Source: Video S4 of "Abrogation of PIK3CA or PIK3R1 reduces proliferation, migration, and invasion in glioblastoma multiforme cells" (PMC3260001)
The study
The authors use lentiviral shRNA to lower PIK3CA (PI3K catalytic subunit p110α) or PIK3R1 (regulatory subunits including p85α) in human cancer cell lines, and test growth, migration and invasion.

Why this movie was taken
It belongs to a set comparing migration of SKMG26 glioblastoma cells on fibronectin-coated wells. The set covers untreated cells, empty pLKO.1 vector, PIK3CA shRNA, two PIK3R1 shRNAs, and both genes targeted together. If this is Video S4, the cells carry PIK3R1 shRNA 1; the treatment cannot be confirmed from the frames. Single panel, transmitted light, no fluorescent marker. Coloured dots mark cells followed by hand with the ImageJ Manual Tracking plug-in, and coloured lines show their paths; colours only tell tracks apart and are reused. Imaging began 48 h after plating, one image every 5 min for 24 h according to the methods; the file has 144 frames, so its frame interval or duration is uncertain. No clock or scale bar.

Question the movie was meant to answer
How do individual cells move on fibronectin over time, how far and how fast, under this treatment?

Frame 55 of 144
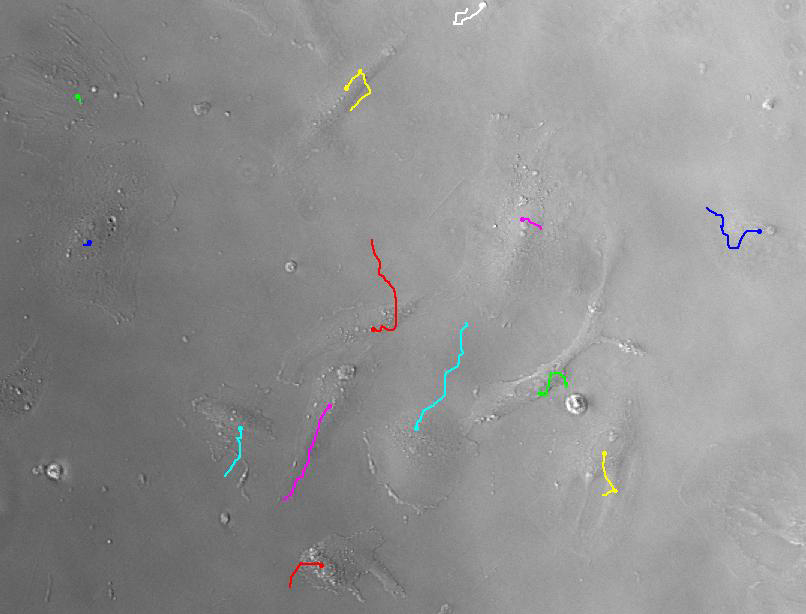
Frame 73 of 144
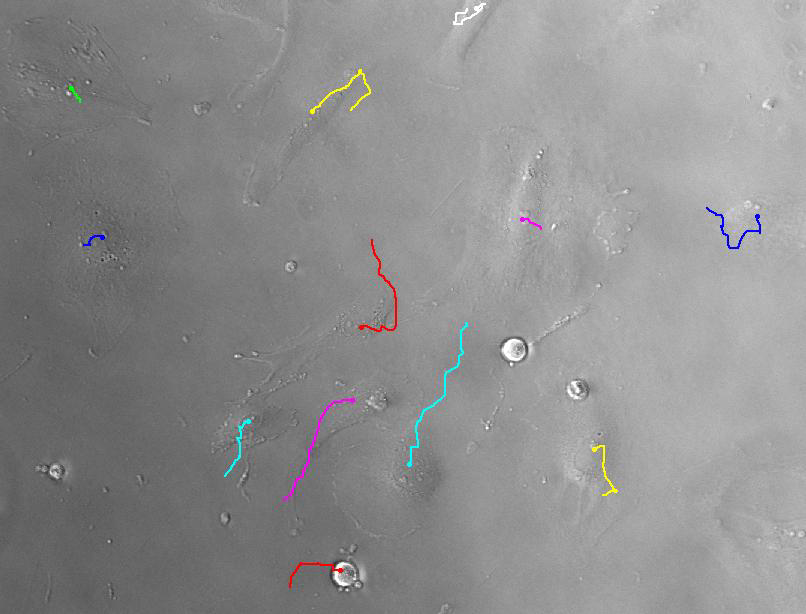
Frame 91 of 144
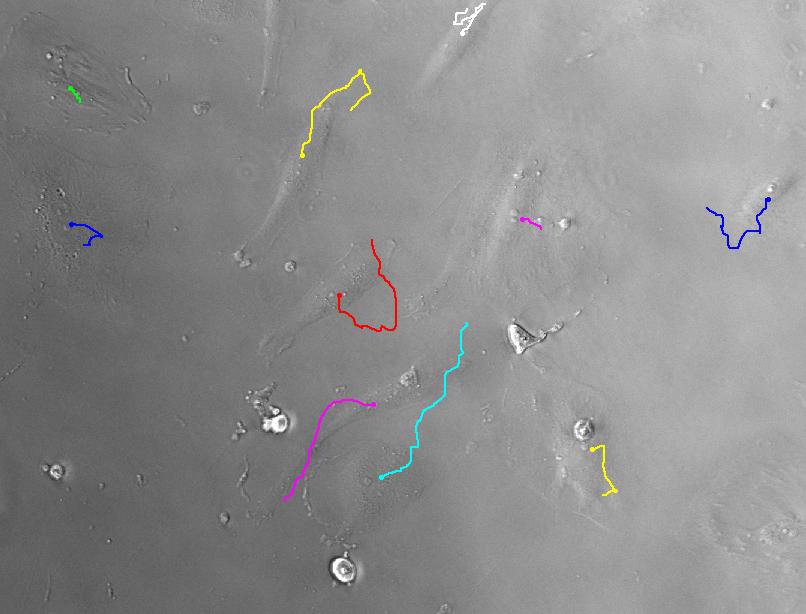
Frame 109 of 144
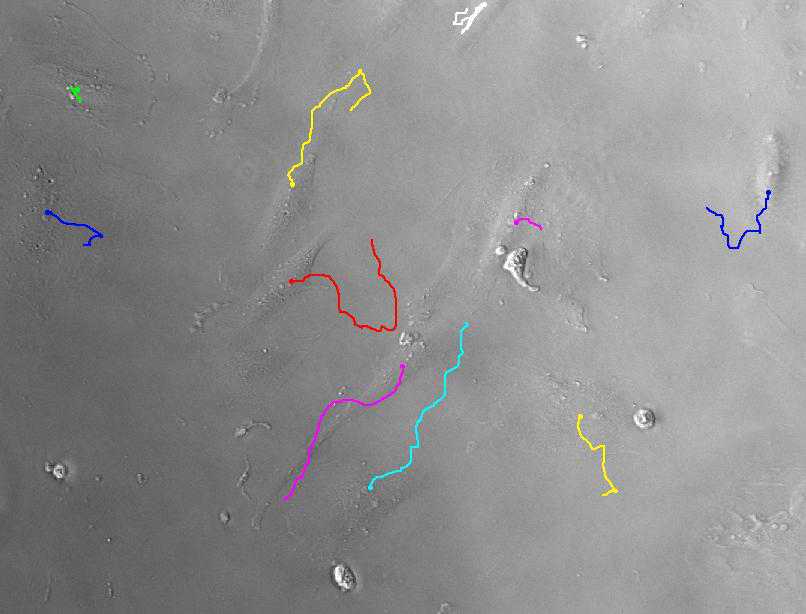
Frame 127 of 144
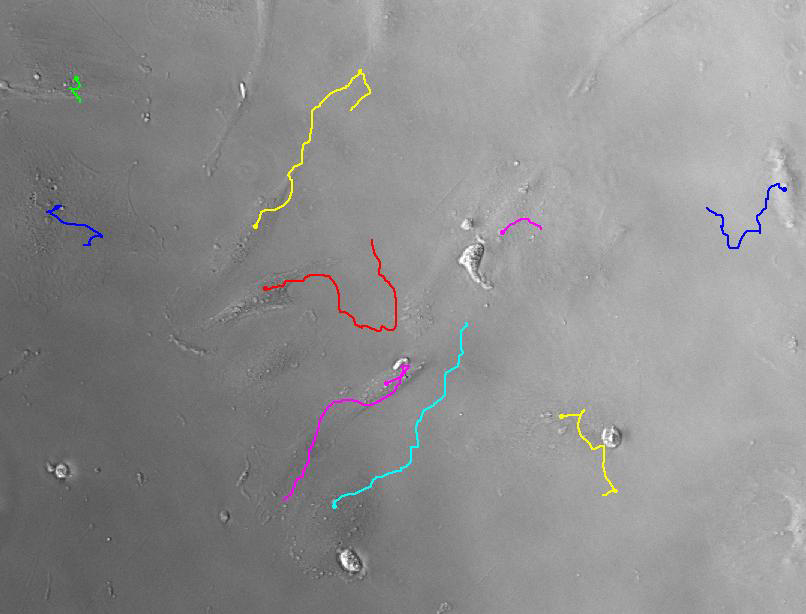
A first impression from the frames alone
Long rounding without division, with two different outcomes. Seen: three tracked cells become spheres for about 10 to 24 frames and none clearly yields two daughters. The star cell blebs and shrinks to an angular remnant. The bottom cell blebs, elongates and shrinks to an oval. The small ruffled cell blebs, then flattens again as one cell by about frame 99 to 104. Known: a stalled mitosis can end in death or in undivided exit. Inference: mitotic arrest could explain all three, but direct apoptosis, or detachment followed by re-adhesion, could too. The background describes only migration, so this is a separate phenotype.

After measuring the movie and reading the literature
Three rounded tumour cells did not clearly divide
In one glioblastoma movie three of three cells that rounded up and could be followed gave no clear pair of daughters (two burst into blebs, one flattened again), whereas in five sister movies 52 of 59 checked rounding events clearly produced two cells.

What cannot be tested comes first. The film has no chromatin or death marker, its treatment label and frame interval are uncertain, and there is only one field. Mitosis and a knockdown effect are therefore inference.

What is seen: three crawling cells become bright spheres between frames 65 and 78, and 0 of 3 give a clear pair of daughters. The star cell stays round about 10 frames, bursts into blebs between 74 and 75, and becomes an angular body that drifts without changing shape. The bottom cell stays round 24 frames, bursts at 94, and shrinks from about 900 px to about 670 and then 500 or less. The small cell rounds at 77, pushes out lobes, is one body at 95 and flattens by 101. A fourth rounds at 142 and is cut off.

The sister movies supply the comparison. Of 59 checked rounding events, 52 clearly give two cells: 11 of 12, 22 of 24, 10 of 12, 8 of 10 and 1 of 1 in s011 to s015. None of the 59 shows a round phase followed by a burst. The sample is not exhaustive and was scored by eye.

Several results go against the first reader. The star cell's area does not clearly fall. Its 10 round frames lie within the slow end of dividing cells (about 8-12); only the bottom cell is clearly longer. No metaphase plate is seen in any of the three, though bands show in s014 and in the fourth cell. One s013 cell rounds, blebs and respreads much like the small cell, and another collapses without rounding, so poor outcomes are not confined to this movie. If files follow the video numbers, shRNA movies s013-s015 still divide, so no single knockdown explains it simply.

Failed mitosis remains the best single account, because the cells round like dividing ones, are of similar size and stay quiet before bursting. I give 0.5 that it covers at least two of the three. Direct apoptosis, re-adhesion and regressed cleavage remain open.

The paper's Figure 6 plots velocity and invasion, and Figure 3 plots growth, lowest for both genes at 25.8%; the passages and supplements I opened do not report cell fate. PI3K inhibitor work already describes mitotic arrest with death or polyploidy, and drug studies describe death against slippage. What is left is a small, unmarked example in one glioblastoma movie: a reason to film with a histone and caspase reporter, not a result about PI3K.

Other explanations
1) Direct apoptosis with rounding, not mitotic: fits blebbing, dense remnants and the missing plate; fits the long smooth sphere less well. About 0.35 for star, 0.3 for bottom. 2) Detachment and re-adhesion of the small cell: fits its constant blebbing and respreading; about 0.25. 3) Cleavage begun and regressed, or a very unequal division, in the small cell: lobes at 84-86 and 91-94, one body at 95; about 0.3. This overlaps with failed mitosis when regressed. 4) Local stress or light damage in this well: the three events begin within about 15 frames (65-78) in one field; divisions in all five sister movies under the same stated imaging argue against a general light effect, not a well effect; about 0.2 as contributor. 5) Pixel or splice artefact: rejected (a check and the frames).

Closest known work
Nearest opened: PMC5841308 (passages): BKM120, a pan-PI3K inhibitor, causes mitotic arrest, then apoptosis or polyploidy, in B lymphoma; same pair of outcomes, different cells and a drug. PMC5347140 (abstract only) says BKM120's growth effect is mainly through microtubules, so the likeness may not be through PI3K. PMC12832742 (passages): PI3K inhibition hastens death of HeLa cells arrested by a kinesin-5 inhibitor; PI3K inhibition alone was less effective, and other lines were not all sensitised. PMC3006339 (passages): slippage and death compete in drug-arrested cells, with arrests of 12-30 h, much longer than here. PMC8306299, PMC6246935 (abstracts only): drug-impaired mitosis in glioblastoma lines. Left as new: three unmarked cells in one SKMG26 movie labelled only as a PI3K-subunit knockdown. I found no report of this in eight searches.

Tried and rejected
Corrections to my first report: I said s015 showed no rounding; a looser detector and a strip show one division there at 53-62. I said the star cell shrank; its area does not fall clearly. s013 (101,172), first unclear, divides at 90. The star remnant's drift could have meant a living cell; it holds one shape and moves together with a nearby bead for much of the time, so I read it as carried. Failed or weak: a check was cut and full of false events, a check failed to load; a check includes debris; the first strip row in a check missed its target; star areas at 63-68 merge with its process and small-cell areas include blebs; nuclei in the respread patch could not be counted. The clump entering at the lower right is dense bodies carried with a flat cell. One of 25 s012 picks (164,505) was not a rounding event and was dropped. Two s011 or main cells still round at frame 144 were not scored.

